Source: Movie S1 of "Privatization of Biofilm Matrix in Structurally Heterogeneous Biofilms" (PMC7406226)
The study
The authors examine how cells that do or do not make the biofilm matrix affect pellicles, the biofilms B. subtilis forms at the liquid-air interface. The two main matrix components are exopolysaccharide (EPS, eps operon) and the amyloid fibre protein TasA. They use mechanical disruption, flow cytometry, competition assays and imaging.

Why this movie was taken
It compares wild type (WT) alone with WT mixed with matrix mutants. Per the methods, mixes were 1 WT to 3 mutant, in 500 µl static MSgg medium at 30°C. Four wells of an 8-well chamber are shown. Reading the caption's order as rows: top left, WT plus Δeps Δtas​A (lacks both components); top right, WT only; bottom left, WT plus Δeps; bottom right, WT plus ΔtasA. Bright-field stereomicroscopy, monochrome, no fluorescent reporter; the illumination gives light reflections in the wells. One image every 15 min for 48 h, played at 10 frames per second. No clock or scale bar; growth area 0.8 cm² per well.

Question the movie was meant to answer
Does adding cells that lack one or both matrix components affect pellicle development compared with WT alone, and if so, how?

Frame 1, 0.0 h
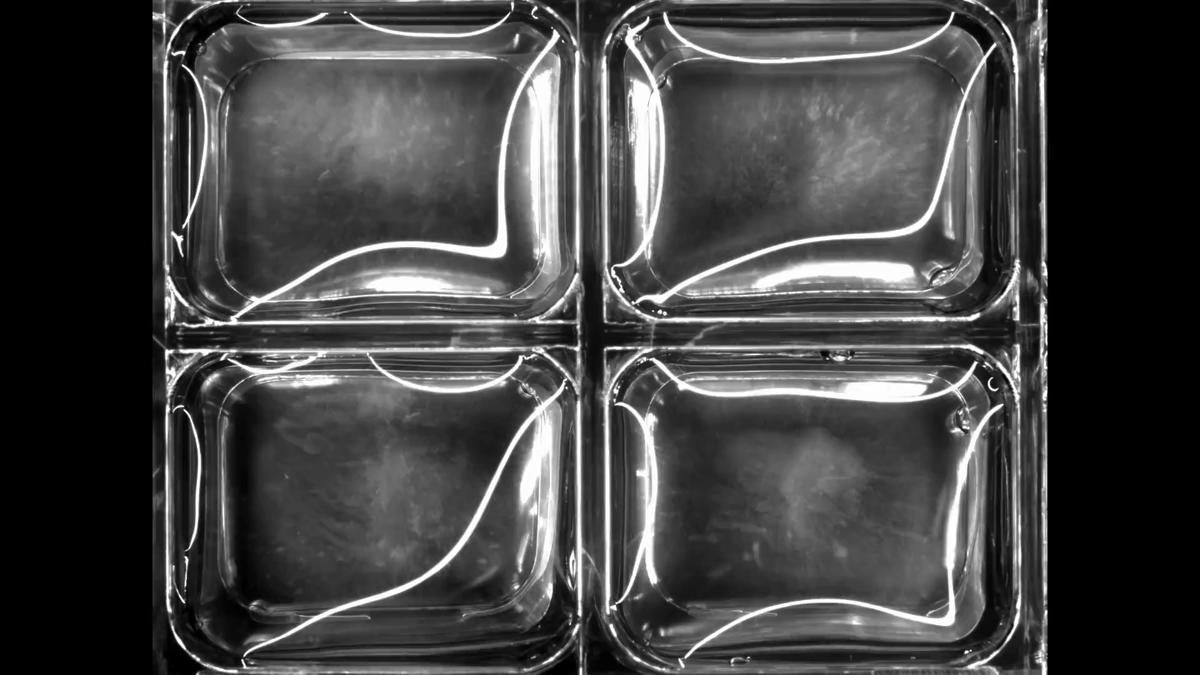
Each well holds *Bacillus subtilis* in still medium, where respiring cells deplete oxygen below and the best supply is at the air interface. In other work, motile cells gather at that surface. A subpopulation then relieves SinR repression of the eps and tapA-sipW-tasA operons, and its secreted EPS and TasA fibres bind chains of cells into a floating, elastic sheet that can wrinkle as it grows under confinement. Because both components are secreted, non-producers may be able to use them.

The experiment tests how far that sharing goes. WT grows alone in one well and makes up only a quarter of the inoculum in the others. There its partners lack EPS (but can make TasA), lack TasA (but can make EPS), or lack both and can only take up space and nutrients. Mutants might therefore delay or weaken the pellicle, or be incorporated into it at little cost.

At the start, no well shows a pellicle. The menisci are smooth and unbroken, as expected of a free liquid surface, and the well floors remain visible. The faint, uneven haze is probably inoculated cells, suspended or settling. It differs between wells, but bright field cannot distinguish WT from mutant, so this says nothing yet about genotype.

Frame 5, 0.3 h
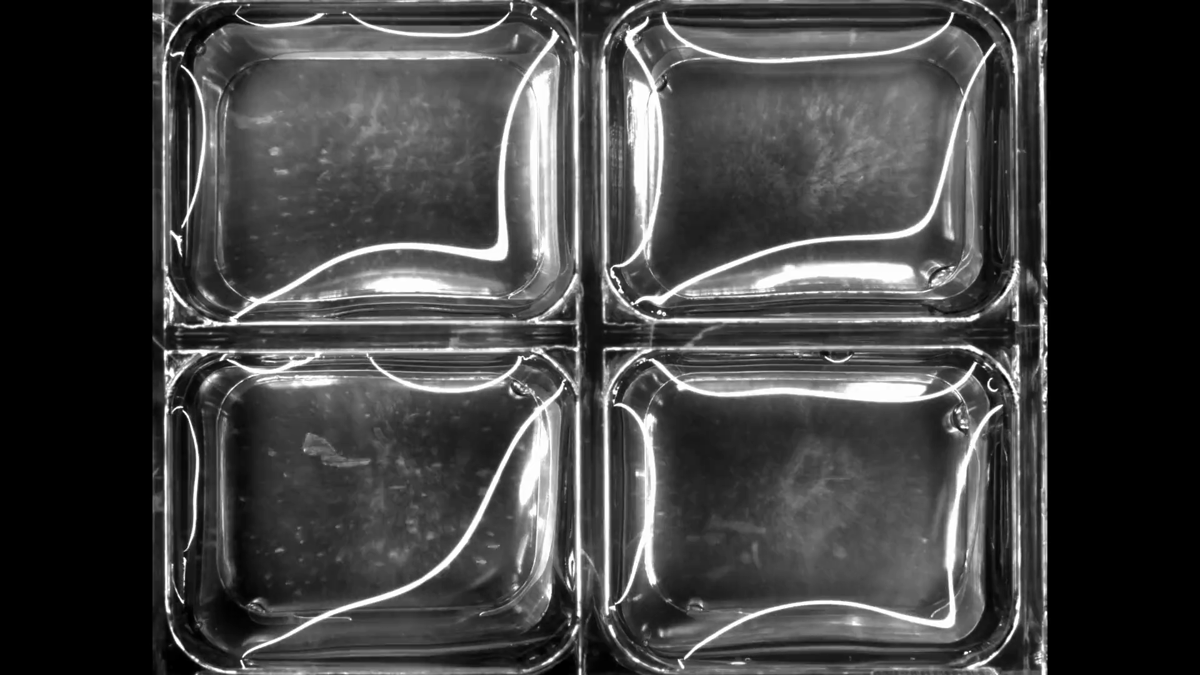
The cells are probably still being redistributed by the liquid rather than building anything. Fifteen minutes is less than one expected generation in MSgg at 30°C, too short for growth and new matrix to make a sheet. In one step between images, the diffuse haze thins in the three mixed wells and discrete pale specks stand out, most clearly in WT plus Δeps ΔtasA and WT plus Δeps. The WT-only well changes least.

Single cells sink too slowly to clear several millimetres of medium this fast. Chains or clumps carried over from the precultures could settle, while convection disperses the rest; lid condensation clearing could also mimic the loss of haze. The larger flake that appears in WT plus Δeps is probably such a preformed aggregate or debris, as nothing that size could grow in this time.

The menisci keep their shape, so no pellicle is evident, and the speck differences cannot yet be credited to missing EPS or TasA.

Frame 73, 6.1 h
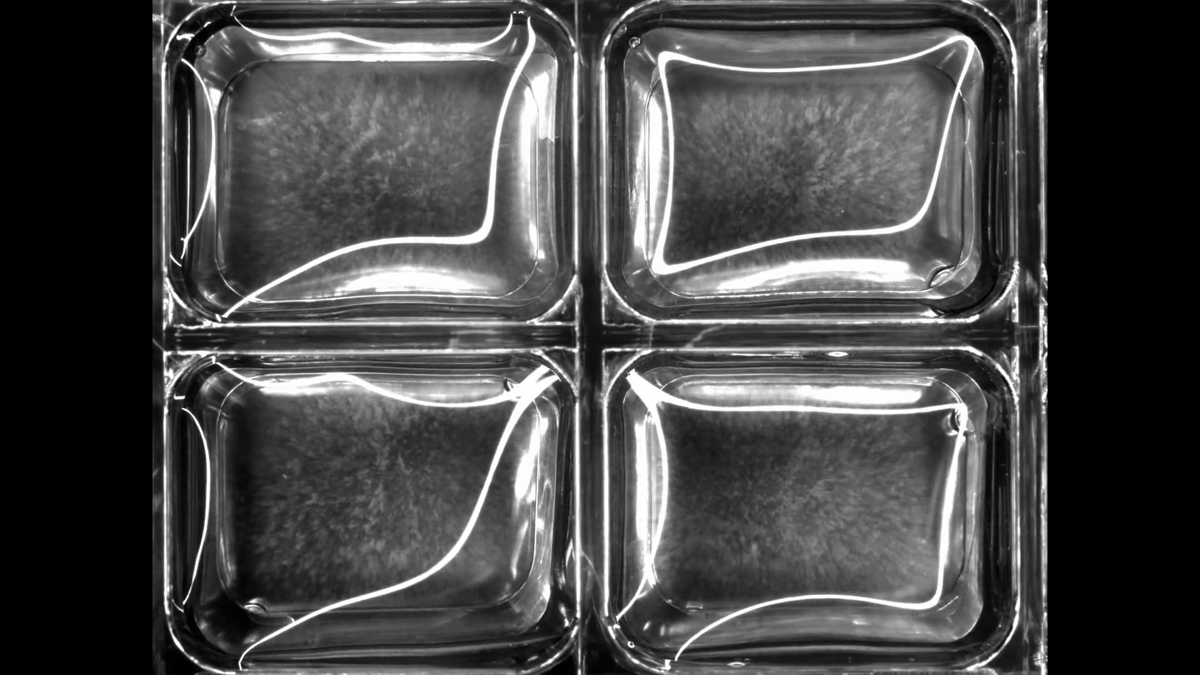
The cells are probably growing as a thin deposit on the well floor, still before pellicle formation. All four wells carry a faint, pale grain within the first hour. The grain then stays in place to 6.1 h while it brightens, most clearly over the last two or three hours. A fixed pattern that brightens where it lies fits settled cells or chains multiplying in place better than drifting suspended clumps. In other *B. subtilis* cultures a submerged biofilm appears before the pellicle (PMC9005697). Bright field cannot show how many cells are also swimming above it, and the radial streaking may partly reflect viewing through the curved meniscus.

WT alone shows the strongest grain early, but the mixes become broadly similar by 6.1 h, so mutant cells cause no obvious early growth defect. Some WT cells may already be expressing eps and tapA-sipW-tasA, but no sheet or wrinkle shows it. The menisci stay smooth and shift gradually, consistent with evaporation or surfactin-altered wetting.

The brightest specks and the flake are gone by 0.5 h, so those were brief visitors, either swept aside or preformed debris. The finer grain left behind keeps settling of smaller clumps a reasonable explanation.

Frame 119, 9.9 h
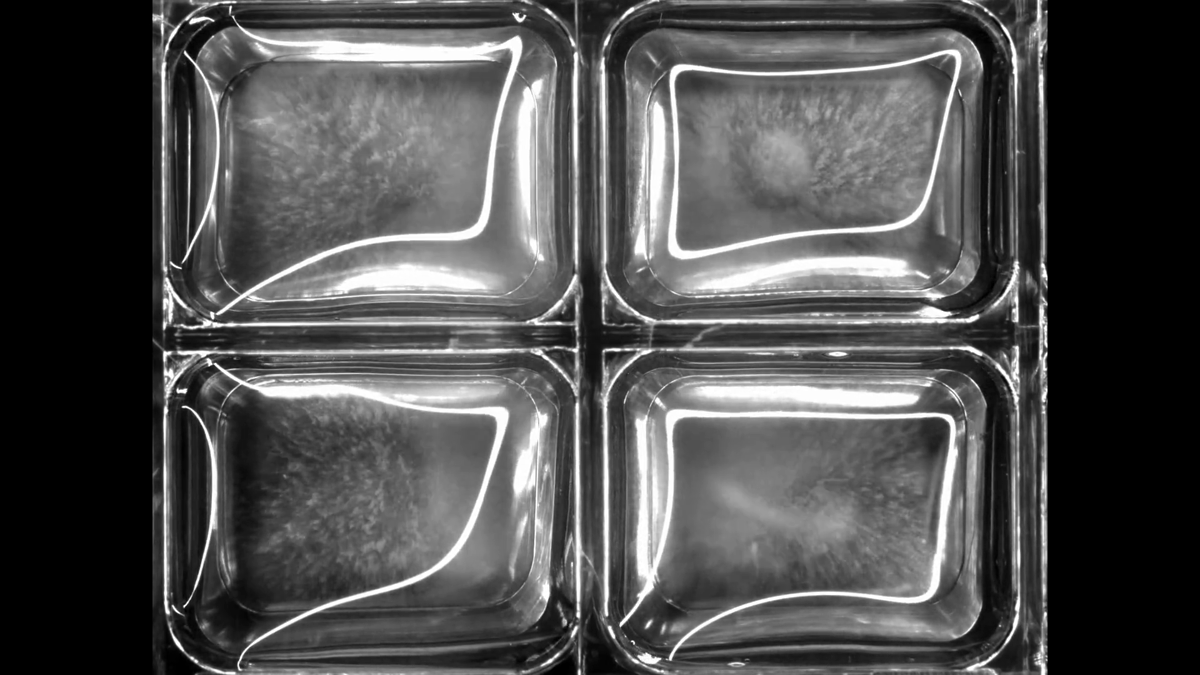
The cells are now probably dense enough to cloud the medium, and many seem to be moving in the liquid, not yet fixed in a matrix. In WT plus ΔtasA, a diffuse cloud appears by 6.3 h and keeps changing shape and position, ending as an oblique band. WT plus Δeps develops a smooth haze along one side by about 7.3 h. WT alone has only a faint smear then, and gains a rounder cloud by about 8.3-8.7 h, which brightens and persists. WT plus Δeps ΔtasA hazes over one side last, by about 9.3 h.

Such shifting clouds fit bioconvection: swimmers crowd toward oxygen at the surface, then sink as dense plumes. Beneath other *B. subtilis* pellicles, moving streaks are made mostly of cells expressing a flagellin gene (PMC6499031). Thermal convection carrying the cells could look similar. The grain disappears only where the haze lies and stays sharp beside it, so the haze probably veils a deposit on the floor and has not resuspended it.

No sheet or wrinkles are visible. Clouding begins in two mixes before WT alone, so its timing does not track matrix capacity. The menisci keep reshaping smoothly, consistent with evaporation or surfactin.

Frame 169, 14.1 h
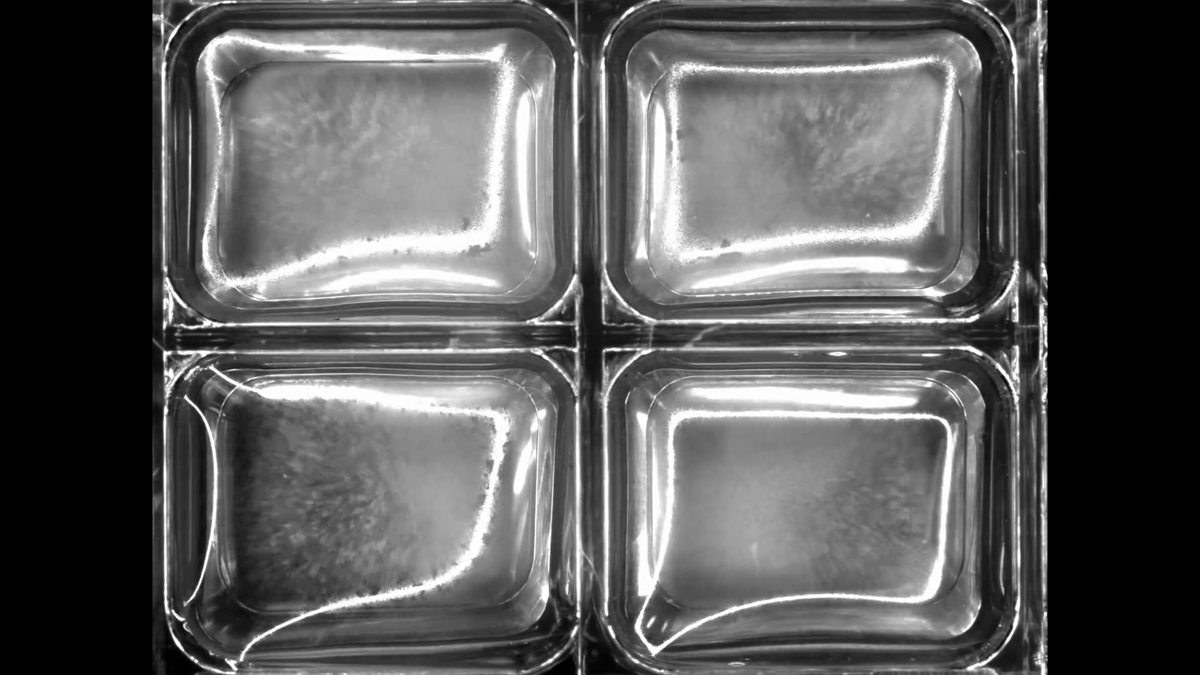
Cells are now occupying the liquid-air interface, probably as clusters beginning to join into a thin pellicle. The surface, until now mirror-smooth, turns rough: its meniscus reflection becomes notched and ragged, then finely grained. This starts in WT plus Δeps ΔtasA at about 11.6-11.9 h and in WT alone at about 12.1 h, only one or two images later. WT plus Δeps shows its first notches by 12.1-12.6 h and is ragged by 13.1 h, while WT plus ΔtasA is only faintly grainy at 14.1 h. Small dark lumps notch the reflection in the two mixes with Δeps strains, whereas WT alone roughens more finely, so the surface clusters may be coarser where most cells lack EPS.

The mix with the least matrix capacity is at least as early as WT, so a three-quarters non-producer inoculum does not prevent surface colonisation. WT may be supplying enough EPS and TasA, but roughness alone cannot show that the cells are bound by matrix; floating chains could also cause it. With one well each, such small leads may be chance.

The distinct clouds in WT alone and WT plus ΔtasA dissolve into broader haze by about 12 h. Denser growth would explain this, perhaps with fewer cells swimming as chaining begins. No wrinkles are visible, so any sheet is probably still thin.

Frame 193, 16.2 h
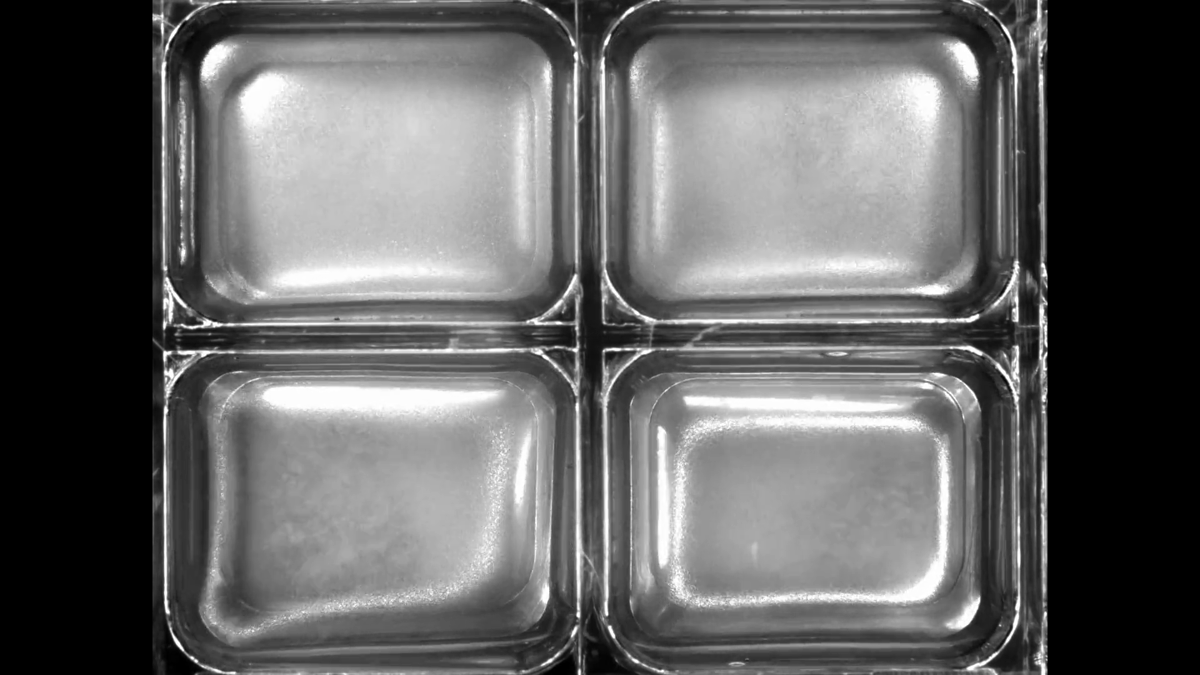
The cells are now spreading from patches into a nearly continuous layer at the air interface, probably the first thin pellicle. In WT plus Δeps ΔtasA and WT alone, the surface stops acting as a mirror: its sharp meniscus reflection becomes granular, broadens and is almost gone by about 15.2-15.5 h, leaving a matte surface. Closely packed cells and chains would scatter light this way. The dark lumps along these menisci also disappear, perhaps merging into the layer. The streaked texture fades beneath, supporting its deeper position, though denser suspended growth could also hide it.

WT plus Δeps keeps smooth stretches of meniscus until about 15.5 h, then becomes grainy all round by 16.2 h. WT plus ΔtasA turns clearly grainy only at 15.8-16.2 h. The double-mutant mix therefore still keeps pace with WT alone, while the single-mutant mixes trail by roughly an hour or more. That lag does not scale with lost matrix capacity and could be well-to-well variation. Without wrinkles, matrix binding and stiffness remain untested.

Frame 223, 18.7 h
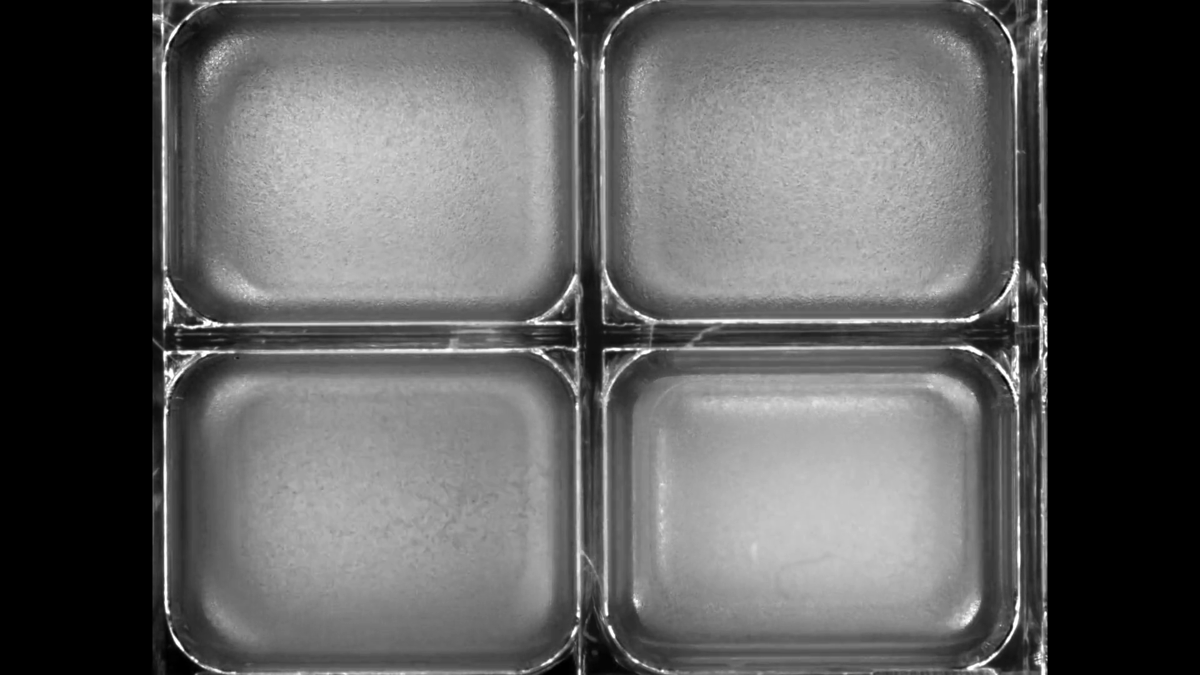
The pellicles are probably becoming cohesive sheets, with growth against the walls starting to buckle them. WT alone, matte and nearly featureless at 17.0 h, gains fine relief by about 17.4-17.9 h that coarsens across the well by 18.7 h. WT plus Δeps ΔtasA follows closely with a similar but somewhat weaker texture. Short, dense ridges and pits fit early wrinkling of a thin elastic film, which would need EPS and TasA to bind the cells, although uneven clustering could also roughen it.

WT plus Δeps loses its skewed meniscus abruptly between 16.6 and 17.0 h, then becomes matte. Surfactin-altered wetting or the spreading film might explain the jump. Small dark creases or pits appear on one side by 17.9 h and spread, so stress or thickness is probably uneven there. WT plus ΔtasA is slowest: its meniscus reflection fades gradually, leaving a mostly smooth layer with one faint curved line.

Non-producers thus have not blocked sheet formation. The double-mutant mix still outpaces both single-mutant mixes, so delay does not track missing components.

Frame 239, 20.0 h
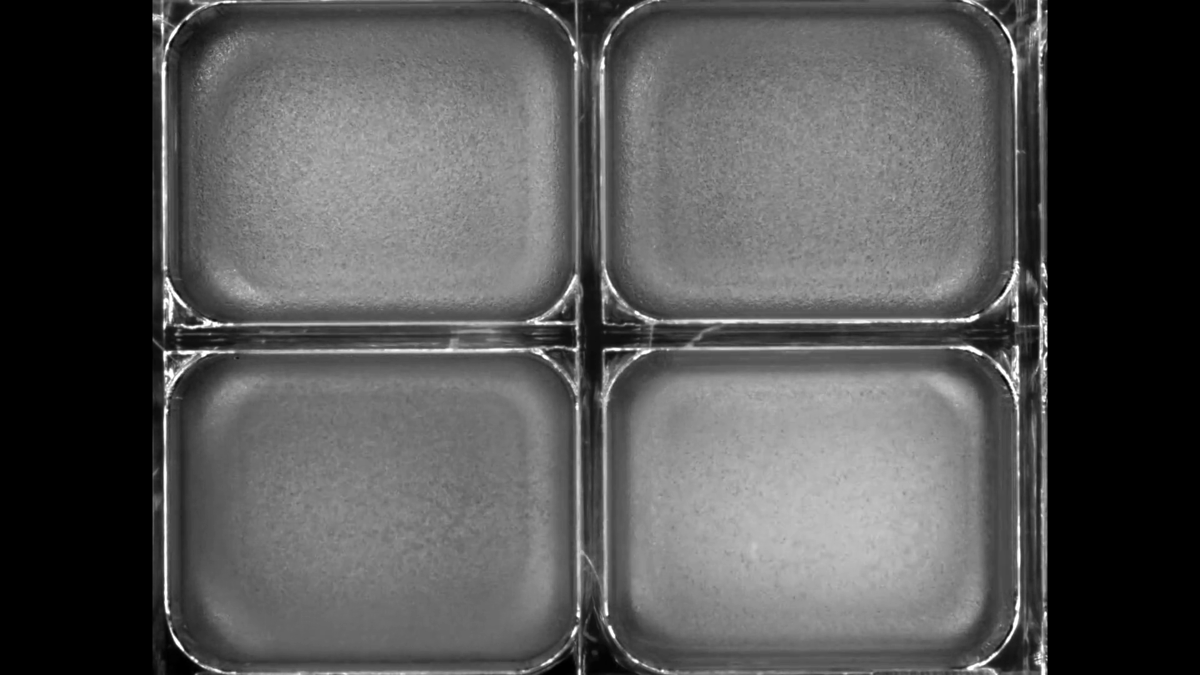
The slowest well is now catching up: in WT plus ΔtasA, cells are probably completing a continuous surface layer. Its remaining meniscus reflection fades through 19.4 h, and by 19.6-20.0 h the layer is matte, with small dark pits or clusters scattered across it and the curved line no longer distinct. The TasA-deficient majority has therefore delayed surface coverage in this well without preventing it. WT cells may be sharing TasA, but bright field cannot show that.

In WT plus Δeps, the creases that marked one side soften into a more even grain, as if growth were filling gaps or evening out stress. WT alone and WT plus Δeps ΔtasA keep a dense, short-scale relief while their surfaces dim, perhaps as thicker, rougher films reflect less light. Their texture no longer coarsens clearly and no long folds appear, so my early-wrinkling reading remains tentative: clustered chains would still fit. All four wells now look covered, so differences should next show in how the sheets fold.

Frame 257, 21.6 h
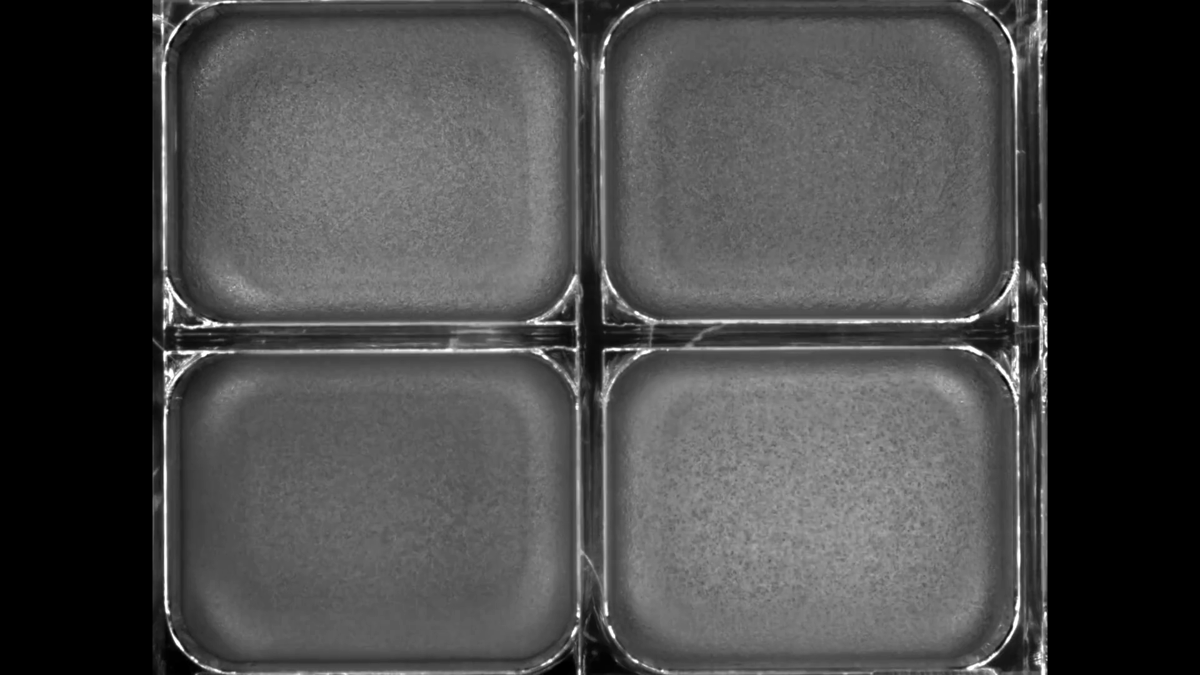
The cells in WT plus ΔtasA are roughening their new surface layer, a step WT alone and the double-mutant mix took about two to three hours earlier. The few scattered dark pits or clusters multiply from 20.3 h until they stipple most of the layer by 21.6 h, while its bright sheen fades. Continued growth probably packs chains into uneven clumps, or starts dimpling a film now bound enough to resist spreading. The spots are more separate than the finer relief in WT alone, perhaps because TasA-making WT cells are unevenly distributed, but bright field cannot test that.

The other three layers dim slowly without folding, consistent with thickening. WT plus Δeps remains the smoothest, its one-sided creases now faint. The relief in WT alone and WT plus Δeps ΔtasA softens a little and does not coarsen, which further weakens my early-wrinkling reading. Missing matrix producers have so far shifted timing and texture in these single wells, while surface coverage is achieved in all.

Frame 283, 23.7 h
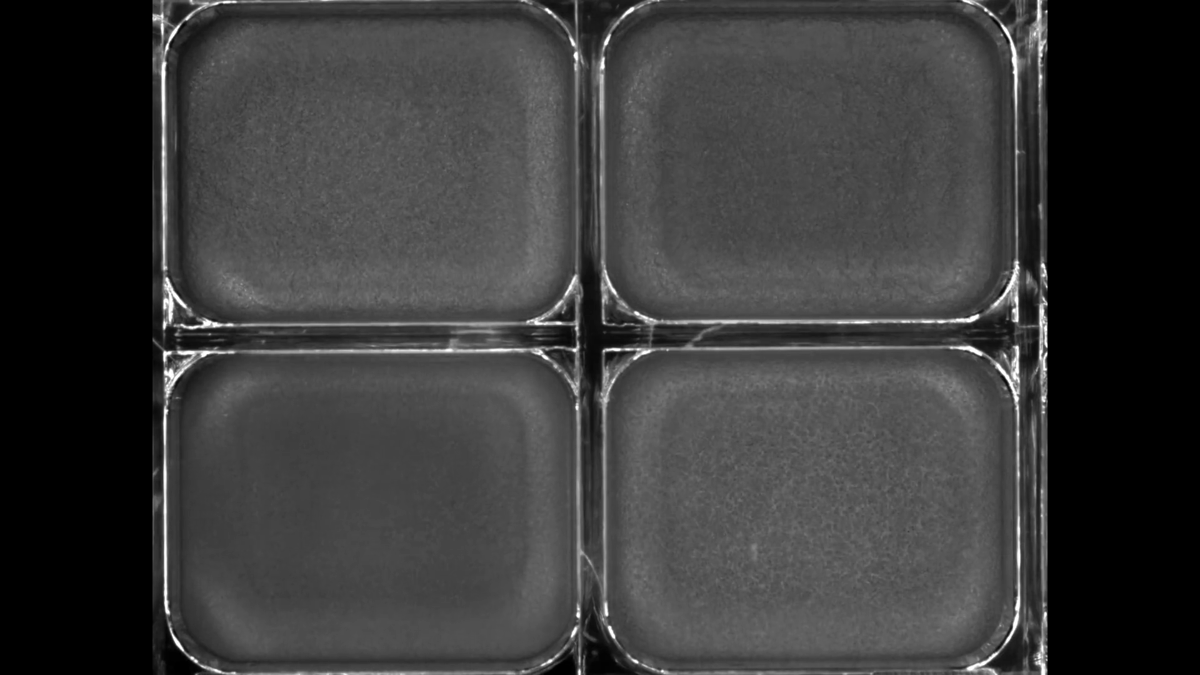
The cells in WT plus ΔtasA are remodelling their surface layer from separate spots into a connected network. The dark spots widen and merge from about 21.9 h, and by 22.7-23.7 h they form a darker ground crossed by fine, pale, winding threads. Merging favours growing patches of denser film over isolated pits. The threads are probably seams where patches meet or small ridges pushed up by crowding, and bright field cannot separate these. A network would also form if WT-made TasA were tying the patches together, but that is a guess.

WT alone gains faint, irregular creases, longer than its earlier grain, mostly on one side and already visible by about 22 h. These could be the first folds of a stiffening sheet. WT plus Δeps ΔtasA keeps its short grain with less contrast and shows a few similar, fainter creases on one side by 23.3-23.7 h, so its surface is not obviously less cohesive. WT plus Δeps becomes almost featureless, so its film is either more even or less buckled. All four continue to dim, consistent with thickening, and none yet shows large wrinkles.

